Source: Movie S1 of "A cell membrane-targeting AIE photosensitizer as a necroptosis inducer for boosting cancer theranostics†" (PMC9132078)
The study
The authors made a light-activated, red-to-near-infrared fluorescent compound, TBMPEI, intended for imaging and photodynamic therapy of cancer cells. When illuminated it produces reactive oxygen species.

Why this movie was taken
To follow cell morphology live during illumination. Cultured 4T1 cells (mouse breast cancer line) were stained with TBMPEI (10 µM) and the DNA dye Hoechst 33342 (1 µM), then irradiated with the 488 nm laser of a confocal microscope, which served as the light source. This file is a single grey panel that appears to be the transmitted-light channel, so no fluorescent marker is visible in it. The paper gives about 6 min of irradiation in 60 loops; this file has 100 frames, so the exact time per frame is unsure. No clock or scale bar is visible in the frames supplied.

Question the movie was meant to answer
Does the appearance of TBMPEI-stained cells change during continuous laser illumination, and if so how and when?

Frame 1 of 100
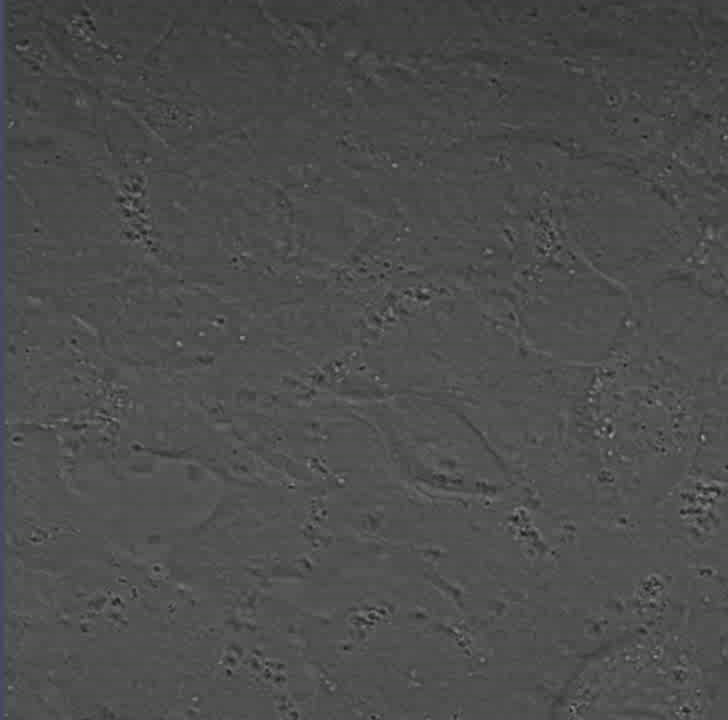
These 4T1 mouse breast cancer cells are alive-looking, spread and attached, with no blebbing or general rounding yet. They form a nearly confluent sheet so thin that their borders barely refract light, showing only as faint lines. An adherent cell keeps this flat shape through adhesions to the substrate, an actin cortex bound to the plasma membrane, and ATP-driven ion pumps that hold its volume steady. Clusters of refractile granules, probably lysosomes, other vesicles and lipid droplets, mark the organelle-rich cytoplasm. The companion Hoechst and TBMPEI channels of the same field identify the smooth areas: the one in the close-up is a cell with its nucleus inside, whereas the scalloped one at lower left holds neither DNA nor dye and is a cell-free gap. The domed, granular cell in the lower right corner is in mitosis: its Hoechst signal is a tuft of condensed chromosomes, so its stronger outline reflects mitotic rounding rather than injury.

The experiment tests whether this shape control survives photosensitisation. TBMPEI outlines the plasma membranes and fills scattered vesicle-like spots but stays out of nuclei, so reactive oxygen species made under 488 nm light should first oxidise lipids and proteins at those membranes. In other photodynamic systems, such damage leads to leaky membranes, failing mitochondria and a weakened cortex, seen as swelling, blebbing or retraction. This frame is the baseline, at or near the start of irradiation.

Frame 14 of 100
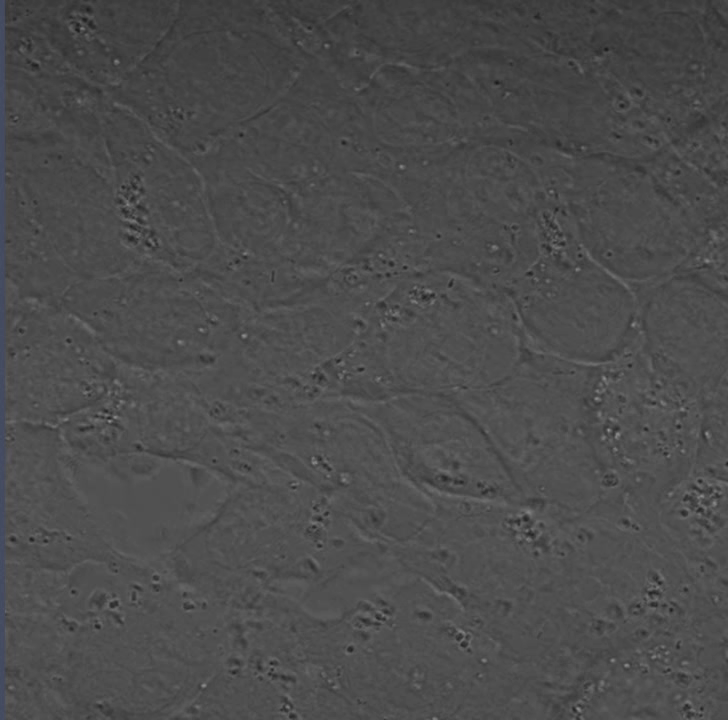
The cells still hold their resting shape, so whatever oxidative damage has begun has not yet overcome their volume control or their adhesion. Their boundaries look clearer than in the first frame, but nearly all of that gain comes by about frame 8, as heavy image compression eases, so it is not evidence of thickening. The membrane outlines marked by TBMPEI in the companion channel keep the same courses, the Hoechst-stained nuclei keep nearly the same outlines, and no cell rounds, blebs or detaches.

Most granule clusters stay near their original places, so the cytoplasm has not been grossly reorganised.

Rounded, faintly textured domains now stand out within many cells; in the matching Hoechst channel some coincide with nuclei and others are whole cell bodies. The edges of the cell-free gap at lower left have barely moved, arguing against retraction so far. The mitotic cell in the lower right corner keeps its condensed chromosomes.

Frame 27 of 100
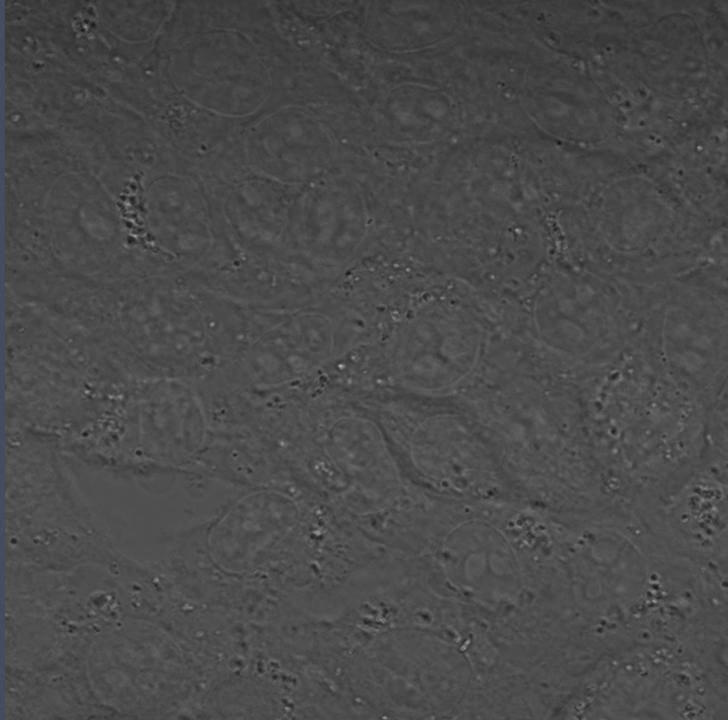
The cells begin to lose volume control: their interiors clear, their membranes start to balloon, and the nuclei become distinct across nearly the whole sheet, each with a thin, smooth rim around one or more rounded bodies, probably nucleoli. The central cell's nucleus shows its outline first, then its neighbours' rims and nucleoli sharpen over the second half of the interval. In unlabelled cells this contrast needs a refractive-index difference, so water and ion entry through damaged membranes could be diluting cytoplasm and nucleoplasm, leaving dense nucleoli more visible.

Focal change may add to it, because borders fade or broaden into dark bands. Swelling has independent support, however: in the companion TBMPEI channel several cell outlines turn smoother and more convex. From about frame 24 a small clear, round bleb bulges from the cell above the lower-left gap into that gap, with a dye-marked membrane around it. Blebs form where the membrane comes away from a weakened cortex and internal pressure pushes it out.

Most granule clusters and the rest of the gap's edge hold their positions. The cells show no nuclear fragmentation or detachment, so attachment survives while the surface begins to fail.

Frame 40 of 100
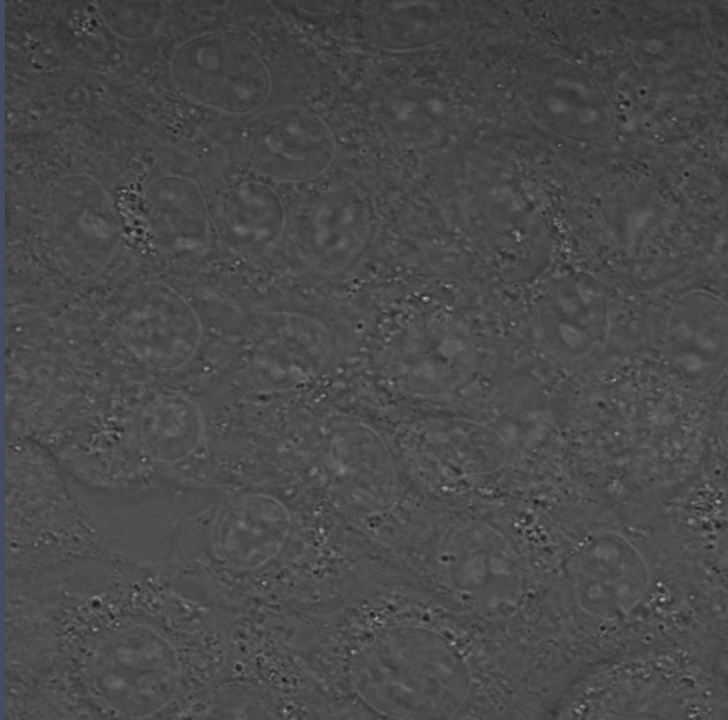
The injury now spreads into the cytoplasm: much of it turns from fairly smooth to finely mottled, most clearly in the second half of the interval. Swollen or fragmented mitochondria and small vacuoles could produce this texture, as in other photodynamic systems, but transmitted light cannot identify the organelles. A companion recording with Hoechst but no visible TBMPEI gains no such mottling, which fits a dye-dependent change, although its light dose is not known.

The nuclei respond unevenly. Several keep their outline size while their nucleoli brighten, whereas a few, including the one just above the lower-left gap, appear smaller. The central cell's nuclear rim fades and its Hoechst section dwindles, so that nucleus is probably being lifted out of the imaged plane as its cell thickens.

The blebbing becomes clear. The cells edging the gap bulge into it with clear, rounded outlines above it and beside the adjacent nucleus, and TBMPEI marks a continuous membrane around them. Another membrane-bound bubble, near the bottom of the sheet, roughly triples in sectional area. Such clear bubbles suggest that fluid pressure is pushing membrane off the cortex. Neighbouring cells have not detached, so adhesion still holds.

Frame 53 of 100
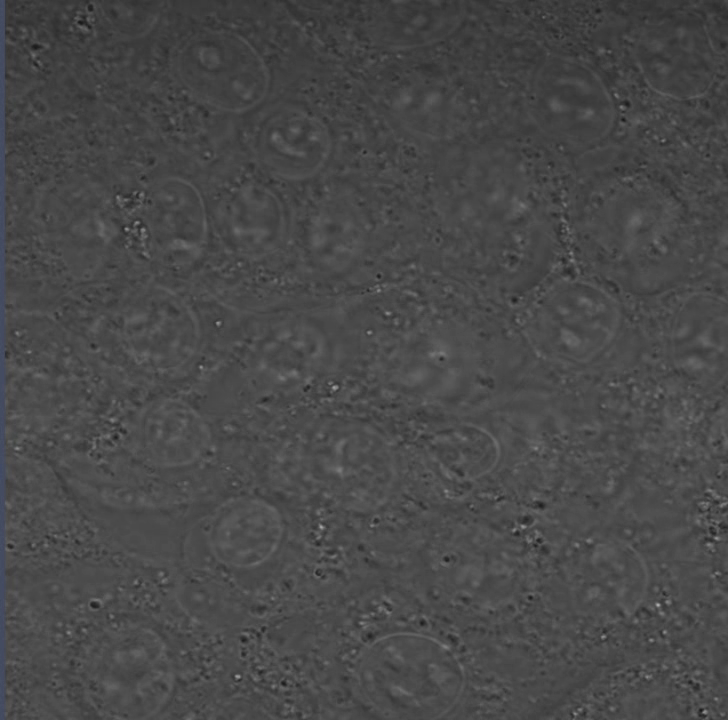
Many nuclei now round up, which suggests the forces that flatten and stretch them are failing. The nucleus beside the lower-left gap shows it best: it is drawn out at the start of the previous interval but nearly circular by frame 46, keeping a sharp rim while its Hoechst section shrinks. The nucleus below and between the central nucleus and its right neighbour, and one in the upper left, likewise contract to smaller outlines. A wider round rim appears around the nucleus right of the central cell by frame 49, but its DNA keeps its width while losing height, so that nucleus is rounding rather than enlarging. Loss of actin tension with cell thickening could round and lift nuclei, and compaction of chromatin may add to the shrinkage. Rounding explains the smaller sections better than focus alone, though the central cell's nucleoli blur as its nucleus leaves the plane.

The cell above the lower-left gap advances a smooth, convex edge into it, progressively covering much of its upper part, and the rounded outlines beside the neighbouring nucleus become larger and clearer. Together with smooth clear zones opening elsewhere in the cytoplasm and dye-marked bubbles at several cells, this supports swelling and blebbing over retraction, although active spreading may contribute to the advancing edge. The sheet stays attached, with no clear nuclear fragmentation.

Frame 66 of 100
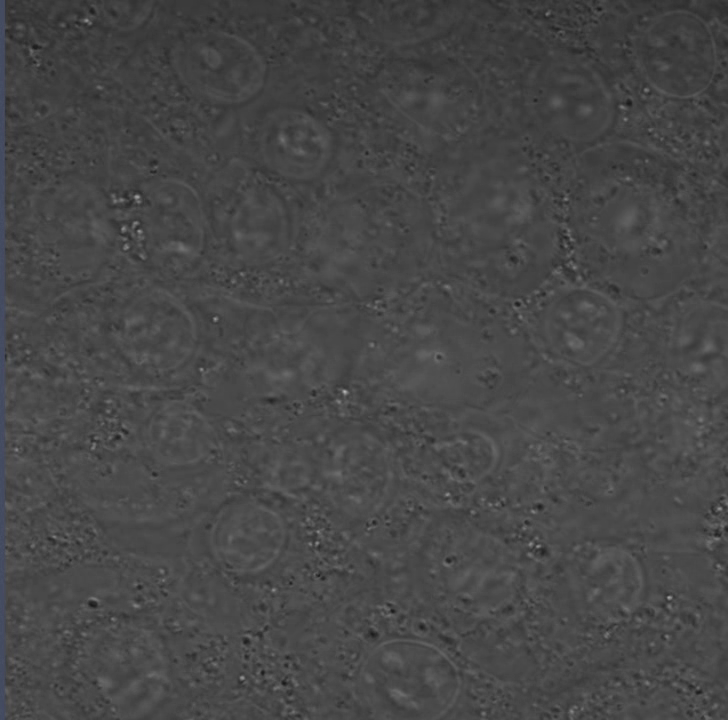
The nuclei now mostly shrink modestly in section while the cells around them swell or dome, so nuclear and cell volume probably no longer change together. The nucleus right of the central cell becomes slightly smaller, as do those at upper left and bottom centre. Its nucleoli look more compact, and a neighbour's, near the upper right, change from elongated to rounder spots. Chromatin compaction or loss of cytoskeletal stretch could explain this, but part of it is geometry: some nuclei have left the Hoechst section altogether, which fits nuclei carried upward in doming cells. The nucleus beside the lower-left gap, by contrast, has stopped shrinking.

Broad, smooth contours emerge around several cells, notably above the rounded nucleus, where the dye-marked cell outline gains about 14% in area, and the central cell's cytoplasm grows smoother as its nucleoli blur. Water entry through damaged membranes probably drives this.

The rounded outlines beside the gap lose contrast in transmitted light, but the bubble below the adjacent nucleus keeps its TBMPEI membrane and its size, so that bleb persists without retracting. A healthy bleb is normally pulled back within a minute or two as its cortex re-forms, so persistence suggests that repair has failed. Granule clusters largely hold position, and the sheet shows no detachment or nuclear fragmentation.

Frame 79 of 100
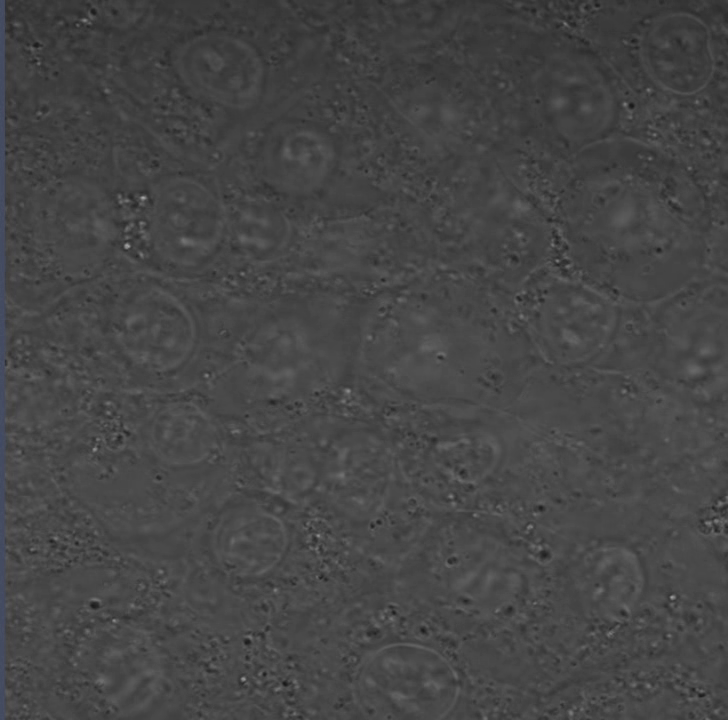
Swollen cells now deflate one at a time, and their neighbours move into the space while the sheet stays attached. At frame 70 the cell holding a tall oval nucleus pulls in on all sides between one frame and the next, its TBMPEI outline losing about a fifth of its area. At frame 72 the swollen cell above the nucleus right of the central one does the same, and at frame 76 so does the broad cell between the central cell and the nucleus at upper middle, again by about a fifth. Because the rest of the field hardly changes at each step, this is neither a focus jump nor a gap in recording. A tear in an overstretched membrane or bleb, releasing internal pressure, is the likeliest cause; swelling followed by membrane rupture is typical of lytic cell death (PMC11564778). Sudden cortical contraction is an alternative, and no leakage marker is present to decide.

The deflations deform what lies next to them. The tall oval nucleus shortens, becomes angular, then more compact, as its left neighbour widens against it. The deflated broad cell narrows to a horizontal band with a sharp upper edge, and the nucleus above moves down toward it, while the central cell's curved margin becomes clearer. The upper-right nucleus gains a notch, which suggests local force or a weakened envelope.

Granule clusters largely persist, blebs remain, and no cell detaches.

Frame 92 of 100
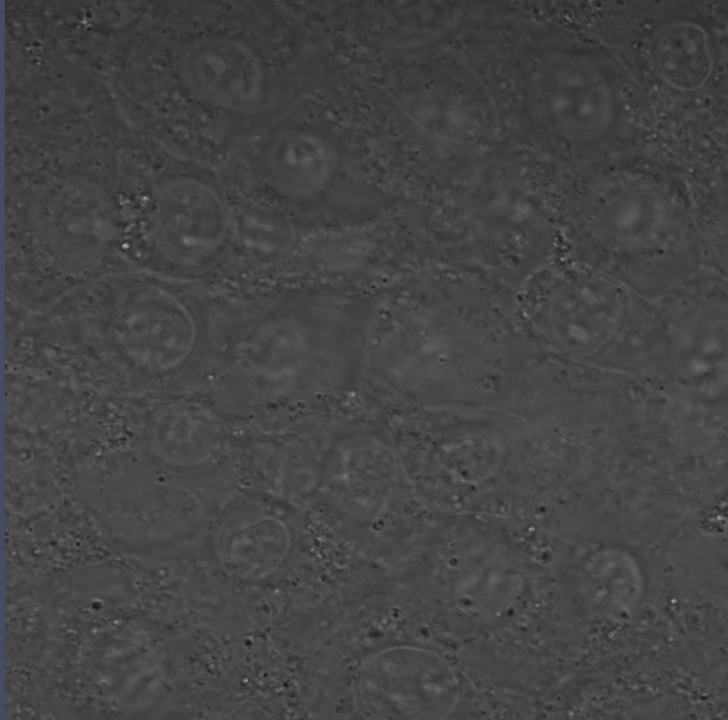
Another swollen cell gives way while several nuclei keep losing section. At frame 90 the large rounded cell above the nucleus right of the central cell pulls in on most sides between one frame and the next: its TBMPEI outline loses about a fifth of its area, its broad contour vanishes and its lower edge narrows toward a V. The rest of the sheet barely changes at that moment, so this is another sudden deflation, probably a pressure release through a torn membrane or bleb, rather than a different focal slice. Its neighbour takes up the slack: the nucleus right of the central cell shifts away from its cell's lower margin, leaving a wider strip of cytoplasm as that margin straightens. Swelling therefore does not rise steadily but ends abruptly, cell by cell.

The notched upper-right nucleus shrinks most clearly, its Hoechst section falling by about 40%, and its notch opens into a flatter, angular side. Water loss with chromatin compaction, or release of cytoskeletal stretch, could explain this; its rim stays sharp, so defocus alone is a weaker explanation. Several other nuclei change little.

The central cell's nucleoli fade further, probably because the nucleus lies outside the sharp plane. Granule clusters and dye-marked blebs persist, with no detachment.

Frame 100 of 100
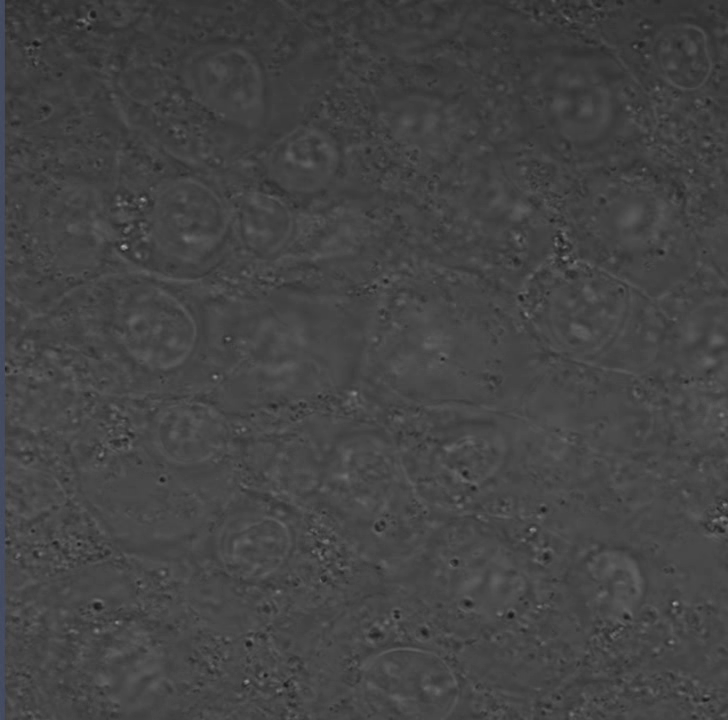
One more swollen cell deflates, and the nucleus it had been squeezing springs back. Between frames 92 and 93 the upper-middle cell pulls in along much of its margin, its TBMPEI outline losing over a tenth of its area. The nucleus beneath it, which had shortened and become angular, regains a taller, rounder outline, and its nucleoli realign lengthwise, then it holds. The upper-middle nucleus itself sharpens its rim and grows larger in the Hoechst section, as if settling back toward the imaged plane, while granular cytoplasm replaces the smooth zone beneath. An elastic nucleus would recover like this once a neighbour lost its pressure. The step is confined to this group of cells while the rest of the field stays the same, so a focus jump or a gap in recording cannot explain it.

This recovery argues against irreversible chromatin compaction in that nucleus. Other nuclei change little, and granule clusters persist. The movie ends with blebbed, swollen cells, several of them abruptly deflated, still attached and without nuclear fragmentation. The mitotic cell in the corner still holds condensed chromosomes and has not entered anaphase. These signs suggest failing plasma membranes, but without a leakage or viability marker the movie cannot show that the cells are dead.

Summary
These adherent 4T1 cells hold a flat shape through substrate adhesion, actin tension and ATP-driven ion pumping. TBMPEI, seen at plasma membranes and in vesicle-like spots in a companion channel of the same field, should produce reactive oxygen species there under 488 nm light. The cells form a thin, nearly confluent sheet that barely changes up to frame 14. Nuclear rims and nucleoli become distinct by frame 27, as cell outlines turn convex and the first membrane bleb enters the lower-left gap (from about frame 24). By frame 40 the cytoplasm is mottled and several blebs are clear. Between frames 27 and 53 many nuclei round up and shrink in section, and a cell margin bulges over the gap. From frame 70 swollen cells deflate abruptly, one at a time (frames 70, 72, 76, 90 and 93); the last releases a squeezed nucleus. The sheet stays attached, without nuclear fragmentation. Loss of membrane integrity and volume control is the likeliest explanation. At the paper's loop rate the file would last about 10 min, which is uncertain.

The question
Yes, the appearance changes during illumination, in order: little up to frame 14; nuclear contrast, swelling and first blebs from about frames 14–27; mottling and more blebs by frame 40; nuclear rounding around frames 27–53; broad swelling by frame 66; sudden single-cell deflations from frame 70. The blebs and deflations are the strongest evidence, because TBMPEI-marked membranes confirm them and the deflations are confined to single cells or small groups; the gain in nuclear contrast is weaker, since focus can alter it. A companion recording of cells with Hoechst but no visible TBMPEI shows steady nuclear sections and no rise in cytoplasmic mottling over 60 frames, which supports a role for the dye. Its light dose is not stated in the movie, and there is no leakage or viability marker, so neither the photochemical cause nor death is proved.

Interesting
First, swollen cells deflate within a single frame, three of them by about a fifth of their sectional area. This could be rupture of the plasma membrane or of a bleb, as in lytic death, or sudden cortical contraction. With another membrane-anchored photosensitiser, swelling and large membrane bubbles within 10 min of light accompanied pyroptosis (PMC9561775). I am sure of the steps, moderately sure of rupture. Propidium iodide or dextran entry timed against each step, with and without glycine to restrain NINJ1-dependent rupture (PMC9754625), would test it.

Second, nuclei round and lose Hoechst section while their cells swell; the median section of those that stay visible roughly halves between frames 27 and 66, and six of 24 followed leave the plane. This could mean loss of actin-based flattening and lifting by doming cells, or chromatin compaction. I am sure of the rounding, less of volume loss. Confocal stacks with labelled nuclear envelope and actin, with and without an antioxidant, would separate these.

Third, a mitotic cell in the lower right corner keeps condensed chromosomes throughout, with no anaphase. Ten minutes may simply be too short, or photodamage may stall it. Confidence in an arrest is low; following mitotic cells longer, with and without dye, would tell.

